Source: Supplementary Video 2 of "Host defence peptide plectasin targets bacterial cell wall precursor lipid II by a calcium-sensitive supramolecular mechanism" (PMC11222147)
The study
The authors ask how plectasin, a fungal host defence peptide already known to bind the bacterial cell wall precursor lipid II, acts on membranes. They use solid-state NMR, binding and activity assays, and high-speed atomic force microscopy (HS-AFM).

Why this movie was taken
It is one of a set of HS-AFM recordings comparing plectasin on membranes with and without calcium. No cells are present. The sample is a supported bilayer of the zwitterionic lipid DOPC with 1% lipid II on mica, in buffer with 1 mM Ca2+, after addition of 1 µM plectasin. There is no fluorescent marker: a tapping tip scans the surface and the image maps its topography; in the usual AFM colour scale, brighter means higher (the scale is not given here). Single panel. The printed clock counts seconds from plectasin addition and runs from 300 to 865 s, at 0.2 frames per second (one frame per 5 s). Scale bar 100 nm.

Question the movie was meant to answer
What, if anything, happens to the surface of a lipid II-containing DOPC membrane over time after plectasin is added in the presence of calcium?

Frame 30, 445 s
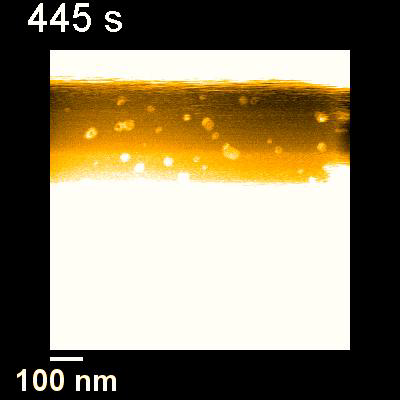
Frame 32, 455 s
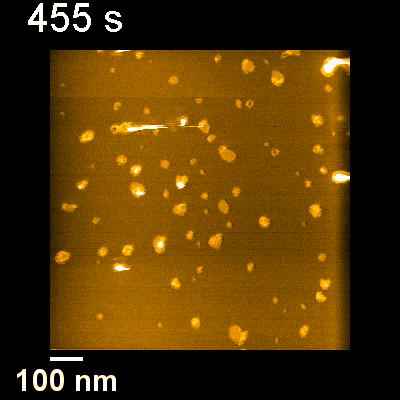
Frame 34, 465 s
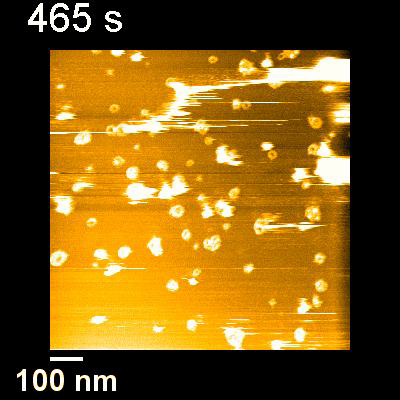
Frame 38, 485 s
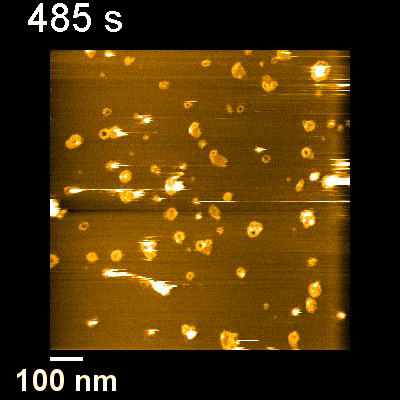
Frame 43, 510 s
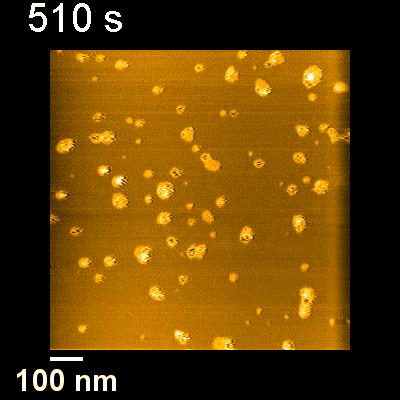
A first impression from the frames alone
Two kinds of raised island coexist: rough or ring-like clusters grow strongly, while smooth, dimmer ones hardly change. Seen: some clusters nearly double in width (about 38 to 70 nm and 32 to 68 nm in the notes), while smooth islands tens of nanometres away go from about 37 to 41 nm or stay the same. At about 505-525 s the smooth islands also look more uniform and dimmer (probably lower) than the rims of growing ones. Tip broadening should affect both. Inference: they may be different materials or packings, for example active plectasin-lipid II assemblies beside capped assemblies or pre-existing lipid patches. A single nucleation-and-growth population sharing one pool would not be expected to split this way.

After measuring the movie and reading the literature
Some raised patches grow, neighbours stay put
After the antibiotic peptide plectasin meets a lipid II membrane with calcium, 13 of 27 tracked raised patches widened by more than 6 nm in radius and 9 of 27 by 3 nm or less; the wideners usually also show a central hole, but growth is a continuum, so two separate materials are not demonstrated.

What cannot be tested comes first: no frame precedes plectasin, heights are uncalibrated, and no other movie repeats this condition. The material of the islands, and why some do not grow, is therefore not shown.

Plectasin binds lipid II and assembles on membranes. Here, on DOPC with lipid II and calcium, raised islands 20-70 nm across appear. The first reader proposed two kinds: rough or ring-like ones that grow, and smooth, lower ones that do not.

The unequal growth is real. Of 27 tracked islands, 13 gained more than 6 nm in radius between 430 and 770 s and 9 gained 3 nm or less. Island 41 stayed at 19-20 nm while 49, the same size at the start, reached 34 nm. Static neighbours rule out uniform tip broadening. Three objects (41, 31, body of 28) are also the quietest from frame to frame.

Two kinds are not shown. Growth is a continuum for which one group fits as well as or better than two; noise is also continuous. Texture at 430 s does not predict growth, and island 20, equally quiet then, grew. The dimness of smooth islands is mostly temporary, with a small late deficit resting on three islands. Initial size and x position do not explain the spread, so some heterogeneity remains unexplained.

Holes accompany growth: 11 of 13 growers and 1 of 9 weak growers have one, and the link survives correction for island size (partial rho -0.63). I first thought that holes trigger growth. Timing did not support this: growth came first in 12 of 12 and 13 of 14 islands by a strict criterion, and 8 against 6 (one tie, of 15) by a lenient one. Order is unsettled, and a trigger role is not supported. After 525 s holed and hole-free islands grew alike.

A caution: the main burst falls between 435 and 500 s, beside blank and streaked frames, so the scanning tip may have helped.

The paper reports the holes as pores and arrows them in Extended Data Fig. 7B, without mentioning static islands. Its Fig. 4 shows rough and smooth packings in another lipid mixture, separated by calcium, a precedent for packing differences but not evidence for them here. Rimmed holes are known for Pep-1. None of four other movies shows this behaviour, and none tests the condition. What is left is modest: uneven, hole-associated island growth in one recording.

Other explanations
(1) Two materials or packings (active beside capped assemblies, or patches present before plectasin): about 20%. Its key tests (pre-plectasin frames, calibrated height, chemistry) cannot be run. FOR: 3 quiet objects, 41, 31 and body of 28, already quiet at 430 s; the paper itself shows rough and smooth plectasin packings, though in DOPC/DOPG and separated by calcium (Fig. 4h,i). AGAINST: no second mode; near-equal heights; noise at 430 s does not predict growth (rho 0.02, n=16; 0.12, n=12); equally quiet island 20 grew.
(2) Tip- or scan-assisted growth or holes: about 15%; needs a repeat at lower force, cannot be run. FOR: the burst adjoins blank frames (445-450 s) and streaking (460-490 s). AGAINST: small rings at 425-435 s precede the streaks; growth continues in clean frames 525-775 s; some islands on the same patch stay unchanged.
(3) Tip broadening or display artefact for the growth: under 5%; static islands in the same frames exclude uniform broadening. The 525 s brightness gap could still be feedback.
(4) Growth set by starting size: not supported over 430-860 s (rho 0.20), though from 525 to 770 s growth does correlate with size (rho 0.59, n=36) and y (0.46).

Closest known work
Nearest: PMC11222147 (source, opened): same movie and figure; reports holes as pores, not unequal growth or static islands. New remainder: per-island growth, its continuum, its link to holes.
PMC12735085 (Pep-1, opened, passages): on supported bilayers, holes often originating from pre-existing pits with rims about 0.9 nm high. Same: holes with raised surrounds. Differs: other peptide, no lipid II; no contrast with static hole-free islands in passages read.
PMC7725780 (daptomycin HS-AFM, opened, passages): oligomers, dimples, toroidal pores with protruding rings. Differs: much smaller pores; no island growth tracking in passages read.
PMC13139365 (NZ2114, opened, passages): plectasin derivative on DOPC/DOPG; no pores or two island kinds in passages read.
PMC9365693, PMC8465339, PMC10672887: abstract openings only, general kin.

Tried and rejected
My first draft proposed that opening a hole switches an island into growth; timing did not support it (growth first 12/12 and 13/14 strict; 8 vs 6 with 1 tie lenient), so it was withdrawn. The first crop was offset about 20 rows, fixed in a check. Connected components merged neighbours, replaced by watershed; islands 11, 13, 14, 16, 17, 28 were excluded from growth statistics. From 525 to 770 s holed and hole-free islands grew alike (2.2 vs 1.9 nm, p=0.63). Texture at 430 s did not predict growth (rho 0.02; 0.12; earlier version 0.32, p=0.31). Noise vs growth overall: rho 0.38, p=0.11. Absolute heights not attempted: no scale.

